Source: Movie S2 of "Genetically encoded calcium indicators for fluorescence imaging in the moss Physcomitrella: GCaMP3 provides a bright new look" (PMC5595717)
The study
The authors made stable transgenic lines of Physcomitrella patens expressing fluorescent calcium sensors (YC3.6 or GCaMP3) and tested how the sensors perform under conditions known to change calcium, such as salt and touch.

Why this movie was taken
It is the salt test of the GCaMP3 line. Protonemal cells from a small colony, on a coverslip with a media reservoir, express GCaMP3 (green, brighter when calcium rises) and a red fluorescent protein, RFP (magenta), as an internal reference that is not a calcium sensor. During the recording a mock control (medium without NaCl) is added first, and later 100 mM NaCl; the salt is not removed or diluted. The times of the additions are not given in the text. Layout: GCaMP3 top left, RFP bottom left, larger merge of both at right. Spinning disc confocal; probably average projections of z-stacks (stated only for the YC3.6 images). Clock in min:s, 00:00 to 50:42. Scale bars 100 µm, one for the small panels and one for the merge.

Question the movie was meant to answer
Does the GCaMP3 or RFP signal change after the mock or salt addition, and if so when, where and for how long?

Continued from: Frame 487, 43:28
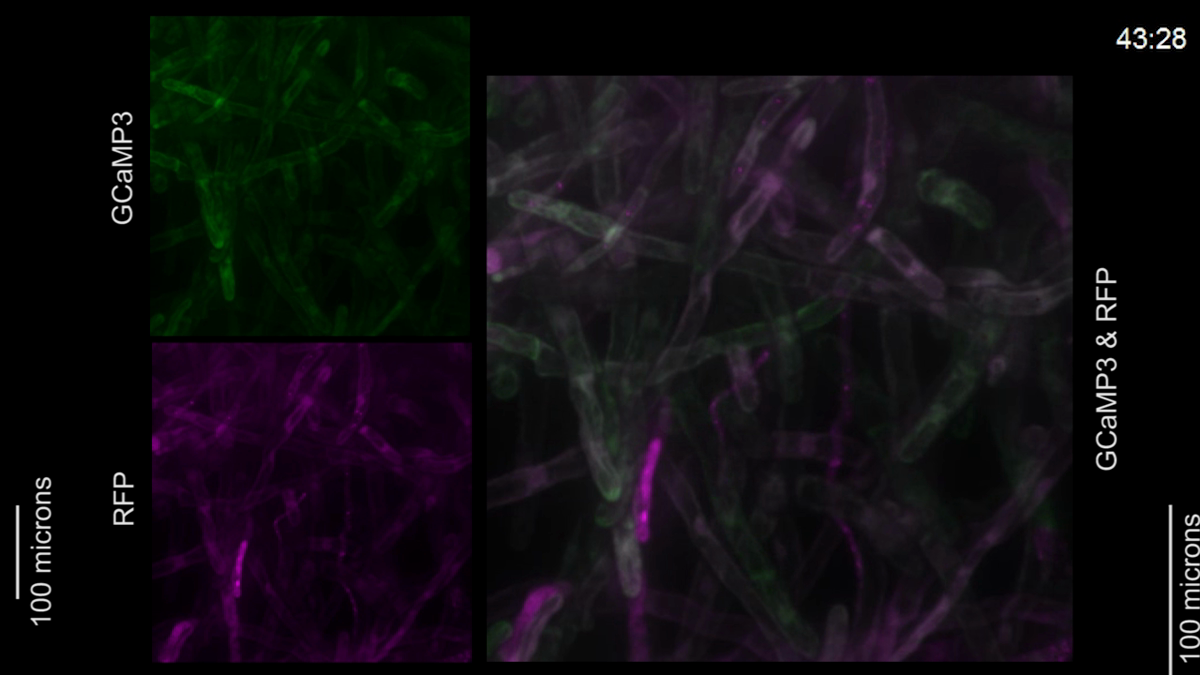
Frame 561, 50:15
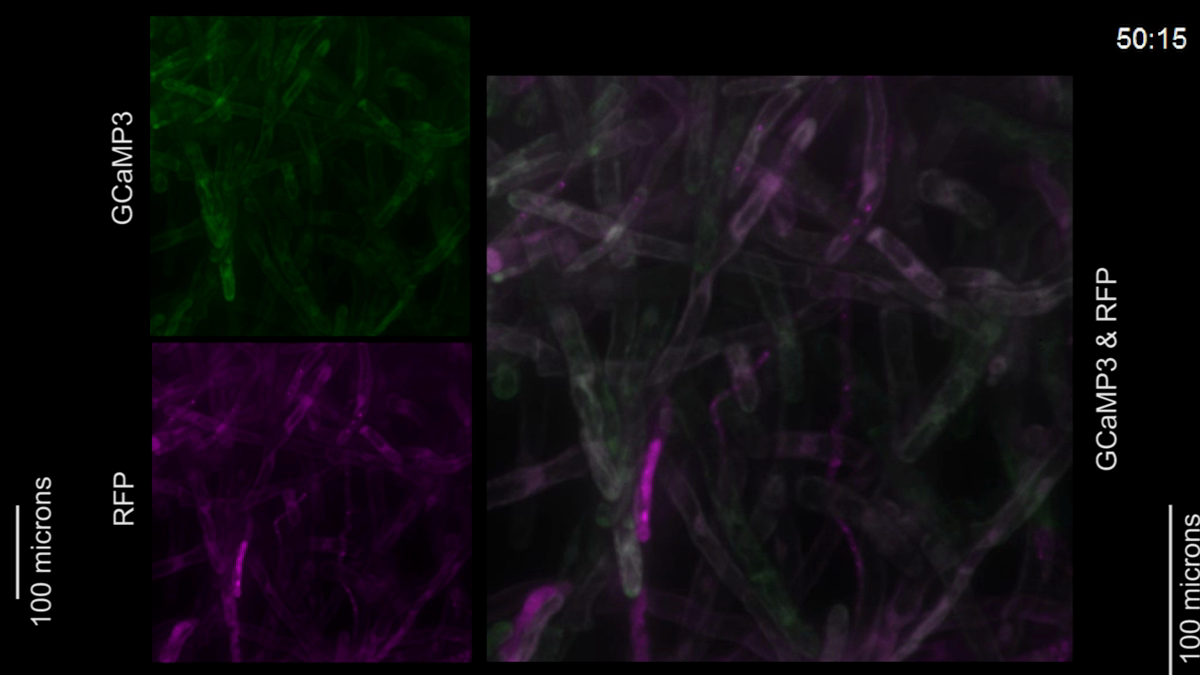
The colony ends this stretch with calcium back near baseline in most cells, while a few keep making single-cell transients in salt. The crossing filament and the upper-right short cell mostly clear by 44:22.

In the lower-right filament the first segment peaks at 44:49 and the next at 46:38. The second rise starts beside the shared cross wall and moves away from it. The same order appeared at 05:26, 13:08, 31:14 and 37:07, with lags of one to two minutes, so the first segment probably triggers the second through a slow relay, or both cycle with a fixed lag. Two of those rounds came before salt, nearly eight minutes apart, so the cycle does not need NaCl.

The front segment of the diagonal row at the right peaks at 45:44, about ten minutes after its last transient, and its rear segment rises slightly near 48:00, about seven minutes after its own. Each segment keeps its own loose interval. A rounded cell right of the RFP-intense one doubles its signal again by 45:44 to 46:11, eleven minutes after its last peak.

RFP barely changes. No collective rise has followed the 18:06 response, so the colony's response to persistent NaCl appears to be a single episode of six to seven minutes.

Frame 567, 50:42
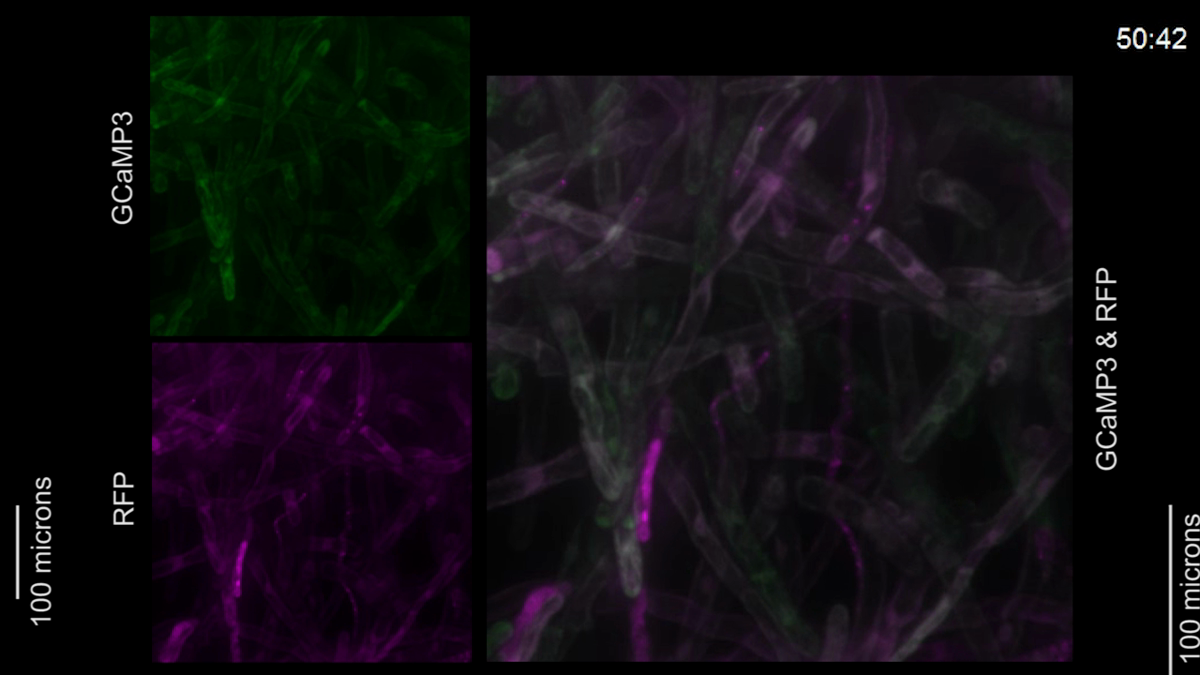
The colony ends the recording near baseline calcium, still able to signal locally with the salt in place. Over these last 27 s the first segment of the lower-right filament begins another transient, six minutes after its last: GCaMP3 brightens modestly along its length up to a sharp boundary, probably a cross wall, while the segment beyond stays dim and RFP is steady. If the earlier rounds are a guide, the neighbour would follow a minute or two later, but the movie stops before that. Neighbouring cells clearly keep separate calcium levels, yet their repeated order suggests that some slower signal passes between them, by plasmodesmata or through the wall space.

Elsewhere GCaMP3 holds steady, including in the bundle at the left. Its persistent brightness more likely reflects overlapping, cytoplasm-rich cells than sustained high calcium. Typical GCaMP3 now sits about 8% above its pre-salt level, with RFP up by about 2%, so resting calcium may have settled slightly higher, though a small focus or position change could do the same.

Across the movie, medium triggered no visible collective response, whereas salt was followed within about a minute by one staggered wave of transients, then recovery.

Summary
Moss protonemal cells keep cytosolic calcium low by pumping it out of the cytosol. Channels can briefly let it back in, and GCaMP3 then brightens. The colony started with several cells lit, which mostly faded by 01:21; after that one or a few cells at a time made transients, some repeatedly, so the baseline was already active. The medium label appeared at 06:20, and no collective rise followed. The salt label appeared at 16:45. Calcium rose weakly by 17:39, in about 9% of the field by 18:06, 53% by 18:34 and 76% at the 19:28 peak. Each place typically stayed above half its peak for about 80 s, probably until pumps cleared it, while others joined until about 22:11, so the colony's response outlasted any single cell's. By 24:27 the colony was back at or just below its pre-salt level with salt still present. Filaments shifted by up to about 3 µm from 18:06 and had almost returned by 25:21, as if turgor fell and recovered. Single cells then kept firing until 50:42, with a loose cluster near 42:00. RFP brightness stayed nearly steady, so calcium changes explain these signals better than movement or focus.

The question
The movie answers mostly. After the mock addition, neither signal changed collectively (06:20 to 16:18), though a response shorter than the 27 s between images could be missed. After salt, GCaMP3 rose across the colony about one minute after the label, peaked at 19:28 and was over by about 24:30. RFP showed no matching change in brightness. The response covered most of the field but varied in timing between cells and segments. The frames at 18:34, 19:28, 20:49 and 25:21 show rise, peak, relay and recovery. The onset coincides with the tissue shift, so salt probably arrived then, but its arrival was not measured, and one colony cannot separate sodium from osmotic effects. The companion YC3.6 movie points the same way: its mean ratio rose about two minutes after the 100 mM label, and not after medium. In another study of this moss, 0.1 to 0.3 M NaCl gave calcium peaks at about 60 s that were over by about 120 s (PMC12030502).

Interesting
Different filaments dominate at different times: many thick, round-ended cells at 18:34, but thinner, RFP-rich filaments by 20:22 to 20:49. Cell types may differ in salt sensing, or deeper cells may receive salt later. The order is clear, the cause is not. Test by scoring chloronema and caulonema identity while a dye reports salt arrival.

Adjoining segments hold different calcium levels, yet two segments of the lower-right filament fired in the same order in five rounds (first at 05:26, 13:08, 31:14, 37:07 and 44:49), the second one to two minutes later. In at least the first and last rounds it rose first beside their shared wall. Within cells, signals advance at roughly 2 to 3 µm/s (19:01, 42:06). Calcium may regenerate within cells while a slower signal crosses the wall. During salt the two segments peaked in the opposite order, as if each were started separately. I am sure of the repeated order, less of true coupling. Test with faster imaging, single-cell ablation and plasmodesmal closure.

Cells repeat at their own intervals: about four minutes for the left-edge spot before salt, six to ten for the lower-right filament and seven to ten for the two diagonal segments at the right. Because the cycles ran before salt, they do not need it; whether salt alters their rate is unknown. Test with long salt-free recordings, equal-osmolarity sorbitol and pca1 mutants.

